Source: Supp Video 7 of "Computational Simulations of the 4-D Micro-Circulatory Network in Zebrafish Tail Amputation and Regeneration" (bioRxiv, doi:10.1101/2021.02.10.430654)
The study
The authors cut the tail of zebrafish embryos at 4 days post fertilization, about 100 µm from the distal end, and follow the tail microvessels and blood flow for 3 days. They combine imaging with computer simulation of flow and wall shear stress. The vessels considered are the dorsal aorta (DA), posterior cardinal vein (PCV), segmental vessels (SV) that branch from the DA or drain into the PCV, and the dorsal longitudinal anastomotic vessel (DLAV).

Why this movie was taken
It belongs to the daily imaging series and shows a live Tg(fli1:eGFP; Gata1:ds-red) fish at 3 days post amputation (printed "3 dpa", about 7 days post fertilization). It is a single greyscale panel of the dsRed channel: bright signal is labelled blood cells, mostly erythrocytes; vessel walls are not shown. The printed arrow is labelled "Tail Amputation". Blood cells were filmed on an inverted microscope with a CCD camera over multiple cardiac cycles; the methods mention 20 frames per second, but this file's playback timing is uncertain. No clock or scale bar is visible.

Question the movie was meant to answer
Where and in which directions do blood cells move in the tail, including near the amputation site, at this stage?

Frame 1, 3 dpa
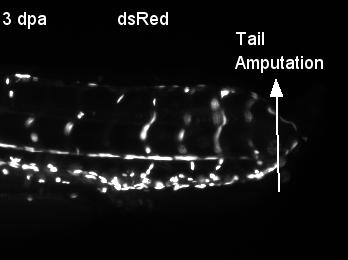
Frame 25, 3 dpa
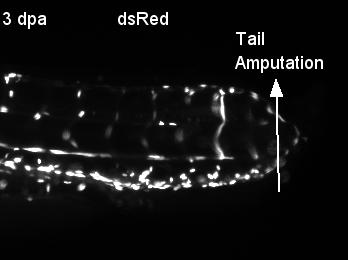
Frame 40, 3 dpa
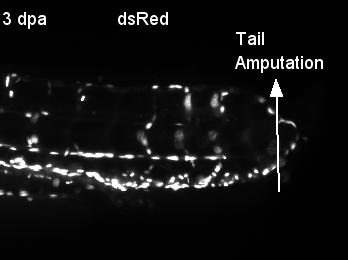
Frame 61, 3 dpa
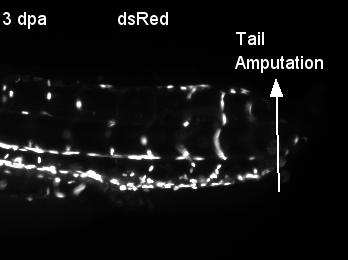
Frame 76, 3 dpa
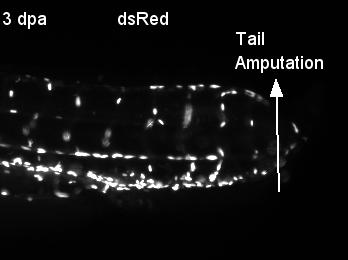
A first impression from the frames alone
The parachordal link may be fed by a nearly stagnant artery rather than by the first vein. Frames: cells on this link are sharp (about frames 22, 107, 129, 343, 984), while the column descending the first SV at the same height is usually out of focus. The sharp cells that park, or climb slowly, at this position share the focus of the link cells. Knowledge: arterial and venous SVs can both connect to parachordal vessels. Inference: the sparse artery overlapping this vein may lose its cells sideways into the link. That would explain its low net upward flow, the parked cells and the low-driven headward traffic. The notes assumed exchange between two veins. Focus is weak evidence, because cells change focus along one SV.

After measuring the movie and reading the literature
A tail artery empties sideways into a neighbouring vein
In one regenerating fish tail, blood cells climbing a small artery mostly appear to turn off halfway up into a horizontal side vessel leading to the next segment's descending vessel, and few cells continue, more slowly, up the rest of the artery.

Zebrafish tail segments are usually drawn as a ladder: arteries rise from the aorta to the dorsal vessel and veins bring blood back down. In this movie there is a cross-rung halfway up. The question was whether the rung between the first and second segments headward of the bright artery is fed by an artery or by the vein lying over it.

Three things cannot be settled here. Walls are not imaged, so the opening is inferred from cell paths. There is no uncut fish of the same age, so injury cannot be credited. And without pressures, the cause of slow flow in the upper artery stays open.

The observation holds. Link cells look sharp while the overlapping descending column is mostly blurred, and all link traffic runs headward, in 57-58 pulses.

Averaging the movie on 56 entries shows a front climbing from near the aorta to the junction in about three frames, with none descending. No control matched it: 0 of 500 and 0 of 1000 random shifts, and 0 of 50 shifts by whole heartbeats, which keep cardiac phase. Descending cells were no commoner than chance (24 of 50 controls as strong). Cells can be followed up and around the corner in many strips.

Single events are less decisive. At a 75th-percentile cut, 22 of 56 come only from below, 7 only from above, 3 both and 24 neither. The artery is therefore the main source as a population result, and some venous entries remain possible.

Two parts of the first reader's account need correcting. Below the link the artery is brisk, about 10-12 pixels per frame; only about 14 cells continue above it, more slowly. Diversion is thus an estimate of 64-80%. And the cells parked at the bend are released downward, so they most likely belong to the vein.

Cells leaving the link descend the second segmental vessel. Two of three other links in the movie show the same source, as does one link at 2 dpa. None is visible in the unamputated or 1 dpa movies, which are younger.

The paper does not report the vessel in the text searched, Figs 1-5, or Fig. S1; Fig. S2 has an unlabelled mid-height line. Perfused, transient shunts from segmental arteries are known (Geudens 2019). What remains new is the lengthwise route to a neighbouring segment in an older, cut tail: a new case of a known kind, and a branch missing from the source's flow model.

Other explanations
1) Fed by the first vein only. For: 7 of 56 events score only from above. Against: no excess over phase-kept controls (24 of 50), z -2.2, rising tracks seen. 0.03.
2) Substantial mixed feeding, artery not the main source. For: 24 of 56 events undecided and some dim entries begin at a blurred cell. Against: mean shows no venous front. 0.10.
3) Heartbeat coincidence. For: both flows pulse. Against: controls shifted by whole beats reach at most 11.1 against 12.6; tracks are continuous. 0.02.
4) Upper artery slow because its dorsal end is narrow or blocked, which then pushes cells sideways. For: cells park near y about 90. Untested; compatible with the main explanation. 0.4 as a contributor.
5) Link made by regeneration rather than a normal larval parachordal vessel. Untested; other links lie far from the cut, which leans to normal. 0.2.

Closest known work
Nearest, opened at keyword passages: PMC6737902, Geudens 2019. At least 77.5% of future arterial ISVs transiently connect to secondary sprouts, 'forming a lumenised and perfused shunt'; it cites Isogai 2003 for three-way connections in 3% of ISVs. Same: a perfused side exit from a segmental artery. Different: theirs is a transient link with a sprout from the PCV during early remodelling; here the path is lengthwise, to the neighbouring segment, in a 3 dpa (about 7 dpf) tail. Left as new: that route, its headward direction, and the slow upper artery, in one fish.
PMC8971683 (opened at keywords): same amputation system, flow rerouted through the nearest segmental artery, arteriovenous anastomosis discussed; no 'parachordal' passage returned.
PMC8205915, PMC6294260 (opened at keywords): no match.
PMC10721208: not opened (abstract opening).
From memory, unchecked: Isogai 2001 described blood-carrying parachordal vessels, which may already cover normal artery-to-vein links.

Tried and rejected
Against my reading: per-event score decides under half of entries (25 of 56 from below; 7 only from above; 24 neither); dim link source weak; outlet average is weaker than the inlet, and some cells may go on into the dim link; climber count needed pruning by eye. Rejected: parked spot as arterial cells (released downward); focus alone as proof; spliced frames (none); heartbeat-phase artefact (0 of 50). The negative test for descending feeders is made where descending cells are plainly visible.

